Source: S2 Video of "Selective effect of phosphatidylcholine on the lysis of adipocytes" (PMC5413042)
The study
The authors compare the two components of an injectable fat-reduction formula, phosphatidylcholine (PPC) and deoxycholate (DC, a bile salt and detergent). They test each on 3T3L1 mouse preadipocytes, on adipocytes differentiated from them, and in rat inguinal fat pads.

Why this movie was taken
It is one of four live recordings (preadipocytes or adipocytes, each with PPC or DC). This one shows undifferentiated 3T3L1 preadipocytes in culture with 0.025% DC for eight hours. The paper calls it live confocal imaging; the frames are a single greyscale panel that looks like transmitted light (DIC-type) and no fluorescent marker is described. There is no printed clock. The frame interval is not stated; 185 frames over eight hours would be roughly 2.6 min each if evenly spaced. The white bar at top right is unlabelled; the related still-image figure, whose legend gives 0.03% rather than 0.025%, uses a 20 µm bar, so 20 µm is likely but not certain.

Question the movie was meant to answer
Does the appearance or number of preadipocytes change during eight hours in DC, and if so, how and when?

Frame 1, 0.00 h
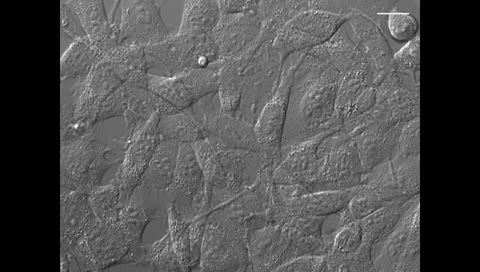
The preadipocytes form a nearly confluent, well-spread sheet and look intact, with no sign yet of detergent injury. These fibroblast-like cells are committed to the fat lineage but have not filled with lipid. They hold their flat, spindle or polygonal shapes through an actin cytoskeleton pulling on adhesions to the substrate, and the smooth concave edges around the few bare gaps fit that tension. Contrast here comes from refractive differences: nuclei show distinct nucleoli, and the granules crowded around them are probably mitochondria, lysosomes and perhaps small lipid droplets, with none of the large droplets of a mature adipocyte. Thin processes cross neighbouring cells. One rounded cell at the sheet's edge could be in mitosis or detaching, and the small, highly refractile sphere is probably debris or a dead-cell remnant.

The experiment challenges the plasma membrane, which normally keeps calcium out and potassium and proteins in. Deoxycholate inserts into lipid bilayers; 0.025% is about 0.6 mM, below the millimolar range usually needed for micelles, so leakiness or signalled death is as plausible as outright dissolution. Lysis should bring swelling, blebs and fading cytoplasm; apoptosis, shrinkage and fragmentation. How long DC has already been present is not stated, so this frame serves as the morphological baseline.

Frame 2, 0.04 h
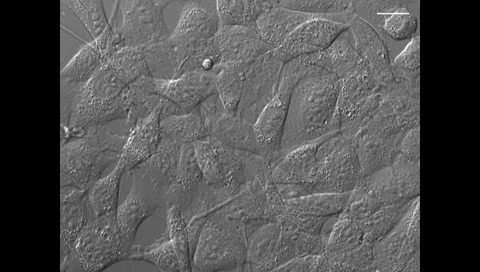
The preadipocytes are alive and moving, rearranging their contacts while their membranes still hold. On the left, the spindle-shaped cell has shifted its granular body along its long axis and thinned into a narrow tail. Thin lamella now covers much of the bare gap beside it, while cells just below have drawn into compact, rounded bodies with concave free edges. Near the top, another cell has pulled in its flanks and domed up. Spreading in one place and retraction in another is ordinary actin-driven protrusion and contraction. Early detergent stress raising calcium and actomyosin tension could add to the retraction, but a single step cannot show that.

Nucleoli and cytoplasmic granules stay crisp, with no clear blebbing, swelling or fading, so widespread immediate lysis did not occur. The rounded edge cell remains round without dividing. Most structures shift by about 2 µm and some margins by much more (if the bar is 20 µm). That is quick for crawling in 2.6 minutes and fits release and recoil of stretched margins, although a longer first interval cannot be excluded.

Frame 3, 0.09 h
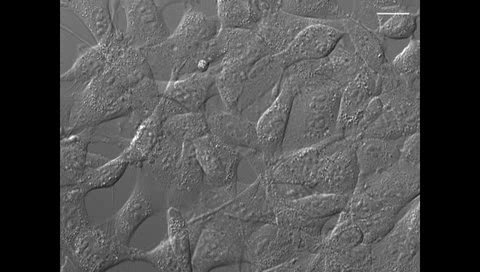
The preadipocytes are still alive and remodelling, but on the left contraction now outweighs spreading. The granular spindle cell keeps its long process across its neighbours, now more sharply drawn and forked at its tip. The compact cell at its lower end has swung sideways and flattened against the sheet, and the broad cell above has pulled its lower margin into a taut edge. Bare substrate opens between them, crossed by fine strands that are probably retraction fibres, so much of the lamella noted earlier was short-lived. A smaller gap opens mid-sheet. Actomyosin pulling against a few remaining adhesions would explain this; deoxycholate-triggered calcium entry or weakened adhesion could add to it, but so could normal crawling.

The rounded edge cell has become oval and lower, which suggests respreading and argues against detachment. Tiny knobs along the spindle cell's lower edge could be early blebs or retraction remnants. Granules remain sharp and no cell fades, so lysis is still not visible.

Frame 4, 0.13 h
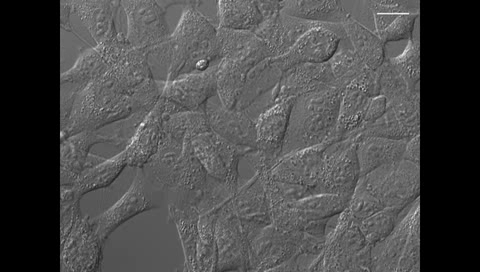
The preadipocytes lose a cell-to-cell bridge at the lower left, and tension redistributes through the cells that remain attached. The arm joining the lower-left cell to the granular, finger-shaped cell has gone. The finger-shaped cell now lies farther into the sheet behind a straight, taut margin, and one large bare area replaces the smaller gap. The cell still spanning the opening has narrowed into an oblique strap with a smooth concave edge, as expected when actomyosin pulls between a few remaining anchors. Adhesion release at the arm probably let it recoil, but whether it snapped or slid away happened between frames.

Mid-sheet, another cell has withdrawn its upper neck, and the spindle cell's forked tip has shortened. Spreading continues too: the compact cell has lengthened along the sheet, and the broad upper cell shows its nucleoli more clearly, consistent with flattening.

Deoxycholate could be weakening adhesion, but ordinary motility remains sufficient. Nucleoli and granules persist without obvious swelling or fading, so the wider gap reflects retraction, not visible cell death.

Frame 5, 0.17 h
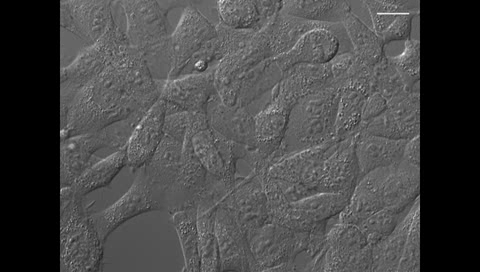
The preadipocytes keep contracting locally, and several are now gathering into compact, thicker bodies while still anchored. At the upper right, a cell draws its body into a round head on a long tapering stalk, with short bars visible across its cleared centre. They could be nucleoli or condensing chromosomes, so early mitotic rounding is possible. The spindle cell on the left has drawn its granular cytoplasm into a smooth, plump body around a discernible nucleus, with its upper end still tapering into the sheet. A granular cell mid-sheet has shortened and rounded, and one at the top edge has become almost circular. Actomyosin tightening the cortex as adhesions loosen would produce this; deoxycholate-driven calcium entry could add to it, and mitotic rounding remains possible for the top cell too.

The response is not uniform. The broad cell above the spindle has dispersed the granules crowded at its upper end, consistent with flattening there, and the strap across the lower gap has widened where it meets the sheet, so the narrowing noted earlier was partly reversible. Short retraction fibres remain beside the gap. Outlines are sharp and granules persist, without clear blebbing or fading, so the membranes still appear intact.

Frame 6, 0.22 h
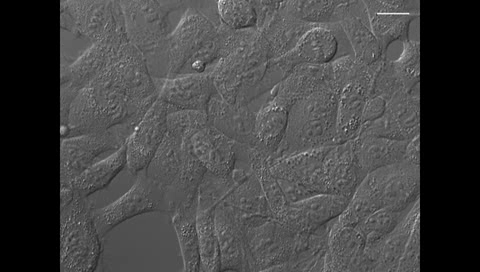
The preadipocytes swing back toward spreading in places, so the compaction seen one step ago was partly reversible and not a one-way collapse. On the left, the plump spindle cell has broadened and its outline softened, with granules now clustered in its lower half. Mid-sheet, the compact oval cell has widened and pushed into the small gap beside it, nearly closing it. Actin-driven protrusion with renewed adhesion would explain both, and suggests these cells still have energy and working motility.

Contraction continues elsewhere. The stalked cell at the upper right is now rounder, and the short bars at its centre stack into a column crossing its long axis, flanked by clear cytoplasm. That is what chromosomes gathering at a metaphase plate would look like, although nucleoli cannot be ruled out in unlabelled cells. Next to it, a neighbour has pulled in its margin and exposed substrate; the granular mid-sheet cell now rings its nucleus with granules. The top-edge cell stays nearly circular, compatible with mitosis or stress rounding.

A bright bead stands out more clearly on the spindle cell's edge and could be a small bleb or attached debris. Neither it nor any cell outline shows membrane failure.

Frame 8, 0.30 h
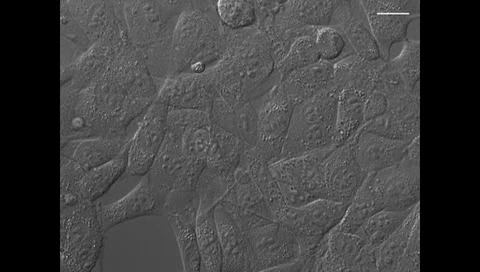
A preadipocyte at the upper right probably divides in the presence of DC. The stalked, rounded cell was still a single granular dome one step earlier, with the column of bars no longer visible. It is now cut by a deep notch into a round lobe and a longer granular one that continues into the stalk. Rounding, bars aligned across the cell and then a cleft parallel to them is the order expected of metaphase, anaphase and an actomyosin ring closing. The lobes are unequal in shape and separating chromosomes are not resolved, so a cell squeezing past a neighbour or a large cortical bulge remains possible until both lobes respread.

Elsewhere the preadipocytes still remodel reversibly. The granular mid-sheet cell has flattened and its granules have moved to opposite ends, so its rounding was not a step toward death. The left spindle cell has become slender again with a smooth, rounded lower end. The bead on its edge has vanished, favouring debris or a transient bleb over progressive injury. The top-edge cell stays round. Nucleoli and granules remain distinct, with no widespread swelling, fading or detachment, so membranes appear intact.

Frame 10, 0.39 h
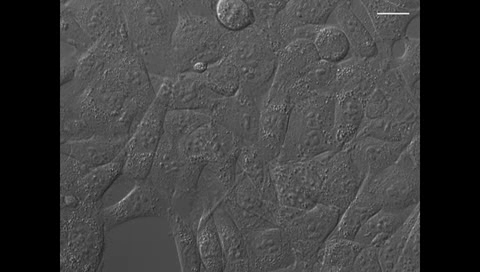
The upper-right division is finishing: the two lobes are now separate cells. The longer one flattens within a step and lies against its partner along a straight contact, as a daughter does when it regains adhesion. The other stays nearly spherical. A band lay across this round cell mid-interval, parallel to the new contact, which fits a separated set of chromosomes in telophase; it is gone by the end. Daughters need not respread together, so the unequal pace does not argue against cytokinesis. The top-edge cell also stays round.

The sheet otherwise keeps remodelling. The left spindle cell extends with straighter flanks, its granules gathered toward its lower end, and a neighbour beside the refractile sphere draws up a sharp, curved margin. Coarse granules collect near the nucleus in a cell below the round one, probably through organelle transport; early deoxycholate stress is possible but unproven. The large gap shrinks only slightly, and nucleoli persist without widespread blebbing or fading, so lysis is still not visible.

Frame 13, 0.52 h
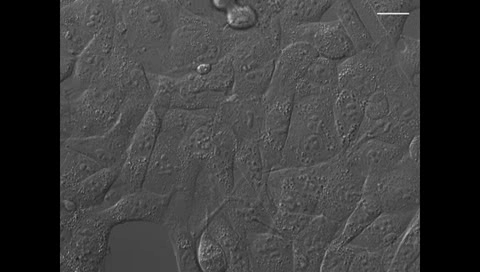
A second preadipocyte now appears to be dividing in the presence of DC. The top-edge cell stayed round, then elongated and is now two refractile lobes joined at a narrow waist, one partly outside the field. Round, then oval, then pinched is the sequence expected of anaphase elongation followed by an actomyosin ring closing, so its earlier rounding was probably mitotic, not stress. Chromosomes are not resolved, and a large bleb remains possible until both lobes respread. Spindle and furrow machinery evidently still work about half an hour in.

The rounder of the two upper-right daughters has flattened into a broad, granule-filled oval, so both now spread and division is the best reading. Near the bottom, a spindle cell becomes plump and refractile, and a sharp band appears across its middle, probably a metaphase plate.

At lower left, the strap cell and its neighbours have spread across the small gap and closed it, while the large gap persists. Granules in the mid-sheet cells are dispersing as those cells flatten. Nucleoli remain distinct, with no visible lysis.

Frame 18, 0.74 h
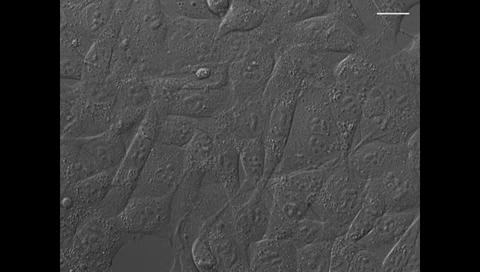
Another preadipocyte divides in DC, and the top-edge division now looks real. The plump cell near the bottom, banded across its middle, slides toward the field edge. About ten minutes in it is pinched, with a second lobe below it; that lobe then leaves the field while the upper one slims and begins to flatten. Band, then waist, then respreading fits metaphase and cytokinesis, although only one daughter can be followed.

The lower of the two top-edge lobes has respread into a flat, granular cell with a tapered point, while its partner stays rounder at the field edge. It kept its dome for roughly half the interval, then flattened quickly, as a daughter does when it rebuilds adhesions. These divisions imply a working cytoskeleton and energy supply.

The sheet is also spreading into the large gap. The strap cell's taut, concave upper border gave way to thin, uneven lamella advancing over the substrate, and its nucleoli became easier to see, consistent with flattening. Actin-driven protrusion now outweighs contraction there, which argues against progressive loss of adhesion. The daughters at the upper right have flattened further, and a central cell stretches into a long spindle. No widespread swelling, blebbing or fading indicates lysis.

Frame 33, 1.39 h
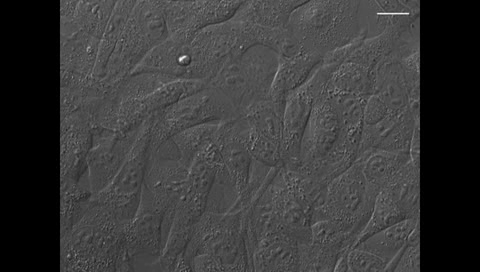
The preadipocytes have crawled and spread across most of the large lower-left gap, so the sheet is healing itself in DC. Lamella filled most of it within the first third of the interval; the edge then wavered, leaving a small bare patch. Tension reopens space elsewhere: above the sheet's centre, neighbours pull back behind an arched margin, exposing smooth substrate or very thin lamella that persists.

The granular cell below the refractile sphere thickens and extends down and left, its end becoming knobby midway and then smoother. That favours transient blebs or ruffles over progressive membrane failure. The left spindle cell loses its straight, raised flanks and flattens, its nucleoli clearer. The rounder top-edge partner also loses its dome, strengthening the case for division.

One central cell has narrowed, with coarse granules at its upper tip and more beside it. Clustered organelles, shed retraction fragments or early vacuoles could explain these. Nucleoli stay distinct and no cell visibly lyses.

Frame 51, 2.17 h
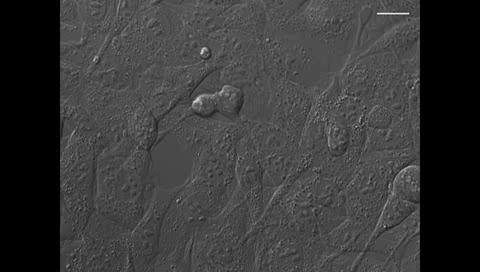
Another preadipocyte probably enters and completes most of a division in DC. The granular cell near the centre, flat at first, draws in over about fifteen minutes into a raised teardrop on a thin tail, holds that shape, then pinches rapidly into two refractile lobes. Cortical tightening followed by a contractile ring fits this sequence. The lumpy lobes could reflect normal blebbing during cytokinesis, but chromosomes are unresolved and apoptotic blebbing remains possible until both lobes respread.

At the right edge, another cell domes up late, perhaps for mitosis. Mid-right, a formerly broad cell shrinks to a compact, sharp-rimmed oval; compression, retraction or early injury could explain it.

The sheet keeps trading gaps: cells cover the smooth area behind the arched margin, while bare substrate opens left of centre and at the upper right. The granular cell beneath the sphere gathers its body leftward, leaving a taut process. Neighbouring cells keep nucleoli and granules, so general lysis remains absent.

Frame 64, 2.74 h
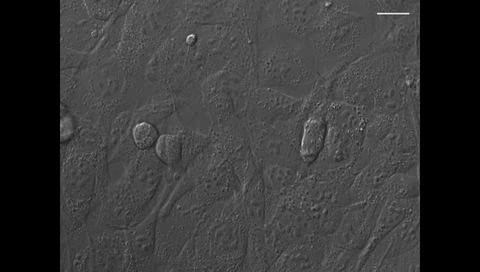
The preadipocytes go on dividing in DC. The two central lobes respread within minutes into flat, granular daughters, briefly joined by a thin strand that is probably a midbody bridge. That settles my earlier doubt in favour of division over apoptotic blebbing.

To their left another cell, probably the granular one that had gathered its body leftward, tightens into a smooth teardrop. Over about twenty minutes it elongates, pinches and becomes two similar spheres; the lower one is already flattening. Equal lobes and prompt respreading fit mitosis.

On the right, a spindle cell rounds up while still tethered, and a bar forms across its centre for about ten minutes, probably chromosomes on a metaphase plate. The bar then disappears and the cell becomes a blunt cylinder, as in anaphase; no furrow shows yet. A rounded cell at the left edge develops a notch and a smaller bright lobe comes into view, so it too is probably dividing, mostly outside the field. The right-edge dome flattens without a visible furrow, so mitosis there is unproven. The compact mid-right oval softens into the sheet, which argues against early injury.

Spreading cells cover most of the bare gap left of centre, and no cell visibly lyses.

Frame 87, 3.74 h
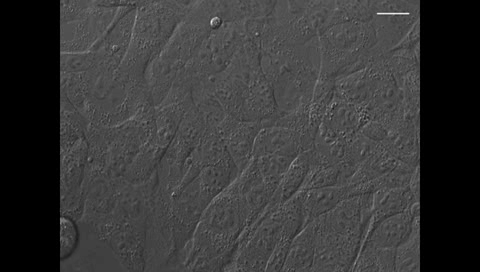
The preadipocytes complete further divisions in DC, and nearly all the raised cells settle back into the sheet. The blunt cylinder on the right pinches into two lobes within a single step, under three minutes, along the line of the earlier bar; this confirms anaphase. Its upper lobe flattens first; the lower stays a tethered teardrop for some twenty minutes, then spreads into a granular spindle. The left pair of spheres respreads even faster, strengthening the case for mitosis there. The small lobe at the left edge also flattens, as a daughter would.

At the lower left, a cell abruptly pulls in, exposing bare substrate, then becomes smooth and spherical and stays so for over half an hour. Mitotic rounding is likely, though stress rounding is possible until it divides. Its neighbours later spread into part of the space.

Coarse granules gather on both sides of the nucleus in one mid-right cell, probably lysosomes, vacuoles or lipid droplets. This could be local DC stress, but the cell remains spread. Cells at lower right lie increasingly parallel, as crowded fibroblasts often do. No cell visibly lyses.

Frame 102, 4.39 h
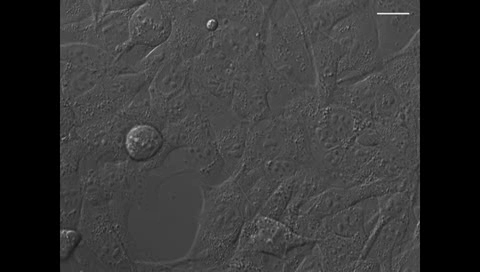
The preadipocytes are still dividing in DC, while a large hole opens in the sheet. The lower-left sphere, round for nearly an hour, elongates, then pinches into two lobes within a few minutes. The lobe still in view is already angular and flattening, so that rounding was mitotic.

At the upper left, a cell draws into a tethered teardrop; its nuclear outline disappears and a row of short bars forms across its middle and stays there for the rest of the interval. This is probably a metaphase plate, unusually clear because the cell remains fairly flat; it has not divided yet.

Near the lower left, a small opening becomes a broad, smooth-rimmed gap of about 2,000 µm² within one step, under three minutes (if the bar is 20 µm), and widens slightly more over the next ten. Such sudden widening suggests adhesions failing under actomyosin tension, perhaps weakened by DC. The granular cell at the gap's upper margin withdraws at the same time, becomes a tethered teardrop, then loses its tail and rounds up. Mitotic entry could have started the tear, but stress rounding remains possible. Thin lamella is already narrowing the gap from its upper and right sides.

Another cell at lower right draws up abruptly into an angular, granular body. The mid-right coarse granules become sparser, weakening progressive vacuolation. No cell visibly lyses.

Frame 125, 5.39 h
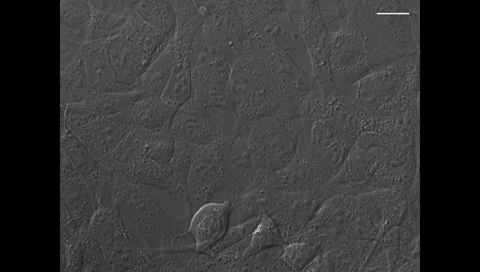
The preadipocytes complete three more divisions in DC, two of them with the clearest chromosome movements in the movie so far. In the upper-left teardrop, the row of bars splits into two parallel rows that move apart, the cell elongates along that axis, and a furrow cuts between them, all within about five minutes. Both daughters are respreading minutes later. In the round cell above the large gap, a central bar persists for about twenty-five minutes, then separates; the cell splits across it within ten minutes, blebbing at one pole as it does, and both daughters are nearly flat ten minutes later. This settles the earlier doubt: its rounding was mitotic, not stress. Alignment, separation and cleavage in order show a working spindle in both cells, and suggest that its checkpoint works too.

The angular lower-right cell becomes a sphere, elongates with a waist, then forms two granular daughters already respreading.

Thin lamella and spreading cells cover much of the gap, so the tear was repairable. The flat cell on its right side later draws abruptly into a raised teardrop with fine tethers. It may be entering mitosis, though retraction remains possible while its nucleus is still visible. Coarse granules persist in mid-right cells that stay spread, and no cell visibly lyses.

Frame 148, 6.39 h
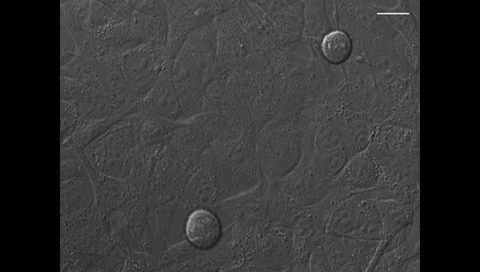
Two preadipocytes probably enter mitosis in DC, but neither divides yet. The teardrop cell above the former gap loses its corners and tethers over about twenty minutes, becomes a smooth oval, and stays raised for the rest of the interval. The nuclear outline once framed by its granules is no longer distinct, which fits nuclear envelope breakdown and favours mitotic entry over simple retraction. No metaphase plate is resolved in it, so delayed mitosis or stress rounding remains possible, although an earlier cell stayed round for nearly an hour before dividing.

At the upper right, a flat granular cell pulls inward later, leaving branched retraction fibres, and takes roughly half an hour to become a sphere. Bright bodies line up across its centre and persist as a band, probably chromosomes congressing to a plate; blebs and fragmentation are not evident.

A raised cell at the bottom edge stays rounded for about forty minutes, then flattens or leaves the field without a visible furrow. The triangular lower-right daughter flattens within about twenty minutes, supporting successful division. Lamella covers most of the remaining lower-left gap, leaving the sheet nearly continuous. Coarse granules persist mid-right in cells that stay spread, and no cell visibly lyses.

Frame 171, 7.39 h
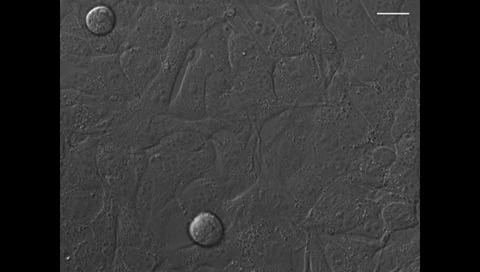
The preadipocytes complete another division in DC, while one of the two mitotic candidates stalls. The upper-right sphere elongates slightly, then within about ten minutes becomes two cells. The lower daughter flattens first; the upper remains a compact, tethered teardrop before settling into the sheet about half an hour later. This confirms that its rounding was mitotic.

The sphere above the former lower-left gap has not divided, although it has now been rounded for well over an hour, longer than the earlier dividing cells. A spindle checkpoint holding a mitosis that cannot align its chromosomes is possible, as is stress rounding; no metaphase plate is resolved. Its smooth rim and persistent granular texture argue against apoptosis or lysis so far.

At the upper left, a granular cell gathers into a tailed teardrop, then loses its tail and becomes a sphere, probably entering mitosis. The mid-right coarse granules first ring a nucleus, then disperse, again weakening progressive vacuolation. The surrounding sheet stays spread, with no visible lysis.

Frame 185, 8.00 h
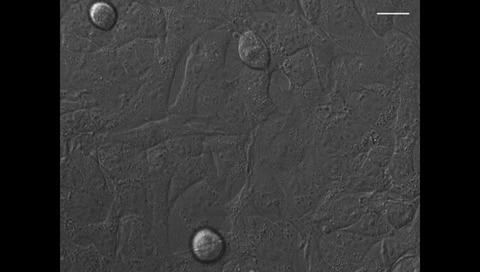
The preadipocytes are still entering mitosis after eight hours in DC. At the top centre, a flat granular cell starts to thicken early on, gathers into a teardrop within about twenty minutes, and stays tethered by a branched tail. This resembles earlier pre-division rounding, but it has not divided. The upper-left sphere stays round, then becomes oval at the very end, possibly in anaphase; no furrow is visible.

The lower sphere remains undivided after roughly two hours. Prolonged mitotic arrest or stress rounding both remain possible. The fine line that crosses it late on continues past its rim on both sides, so it is probably a fibre or cell process over or under the sphere, not a chromosome plate. The sphere keeps a diameter near 20 µm (if the bar is 20 µm), a smooth rim and a granular texture, which argue against swelling, fragmentation or lysis.

Coarse granules persist mid-right in spread cells, and the sheet stays nearly continuous. Across the movie, divisions and gap closure outweigh injury, with no visible lysis at this dose. Serum albumin, if present, could buffer DC, and without an untreated control subtle slowing of growth cannot be excluded.

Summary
3T3L1 preadipocytes keep a connected sheet by pulling on substrate and neighbours with actomyosin while actin-driven lamella extends into open space. In the first 0.2 h, cells retracted and rounded locally, opening a lower-left gap of about 1,700 µm² (if the bar is 20 µm). It shrank from then on and was nearly covered by about 1.1 h. A second tear opened within one step just before 4.1 h, reached about 2,600 µm², and was almost covered by 6.4 h.

Division continued throughout. About twelve cells rounded, pinched and respread as daughters: three in the first 0.7 h, four between 2.1 and 2.8 h, four between 4.1 and 5.3 h, and one near 6.6 h. Two or three at the field edges are less certain. Several showed a probable metaphase plate, and in one, at about 4.6 h, two chromosome rows separated before the furrow. At 8 h, three raised cells remained: two probable mitotic entrants and one sphere that had not divided after roughly two hours. Cell texture faded by about a fifth in the first half hour, then held. Bare substrate dimmed at the same time, so part of this is illumination, though flattening could add to it. No cell visibly lysed.

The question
Appearance changes, but mostly reversibly: early contraction and gaps (0.00–0.22 h), respreading (by about 1 h), and a second gap (open by 4.1 h) that closes almost completely. I saw no wave of swelling, sustained blebbing, fragmentation or detachment. The divisions must have added cells, but cells crossing the field edge limit any estimate of net number.

The movie answers partly. It shows clearly that 0.025% DC did not visibly destroy this sheet within eight hours. In the companion recording of preadipocytes in PPC, I found one clear division and more smooth, cell-poor area late on, so DC does not look the more harmful of the two here. That is one field each, at different starting density, and neither is an untreated control. Whether DC altered motility or slowed proliferation therefore remains open, as do delayed death, subtle permeability and higher doses.

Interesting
1. One sphere stayed rounded for about two hours without dividing, while others cleaved between about ten minutes and an hour after rounding. A spindle-checkpoint delay or stress rounding could explain it. Confidence is low, from one cell. Labelled histone and tubulin, with longer recording and vehicle controls, would distinguish them.

2. Movement was strongest early: the typical shift per frame fell from about 2 µm at the start to about 1.1 µm within ten minutes and 0.6 µm by the end. The PPC recording shows a similar decline, so handling, medium change or settling on the microscope explains it better than a DC-specific effect. The sequence is fairly certain, its cause is not. Adding vehicle alone, with calcium imaging, would test this.

3. Coarse granules persisted mid-right, clustering and dispersing in cells that stayed spread. They may be lysosomes, vacuoles or lipid droplets, perhaps handling detergent-damaged membrane. Their presence is fairly certain, their identity and link to DC are not. LysoTracker, a neutral-lipid dye and galectin-3 puncta, compared with untreated cells, would identify them and reveal lysosomal damage.

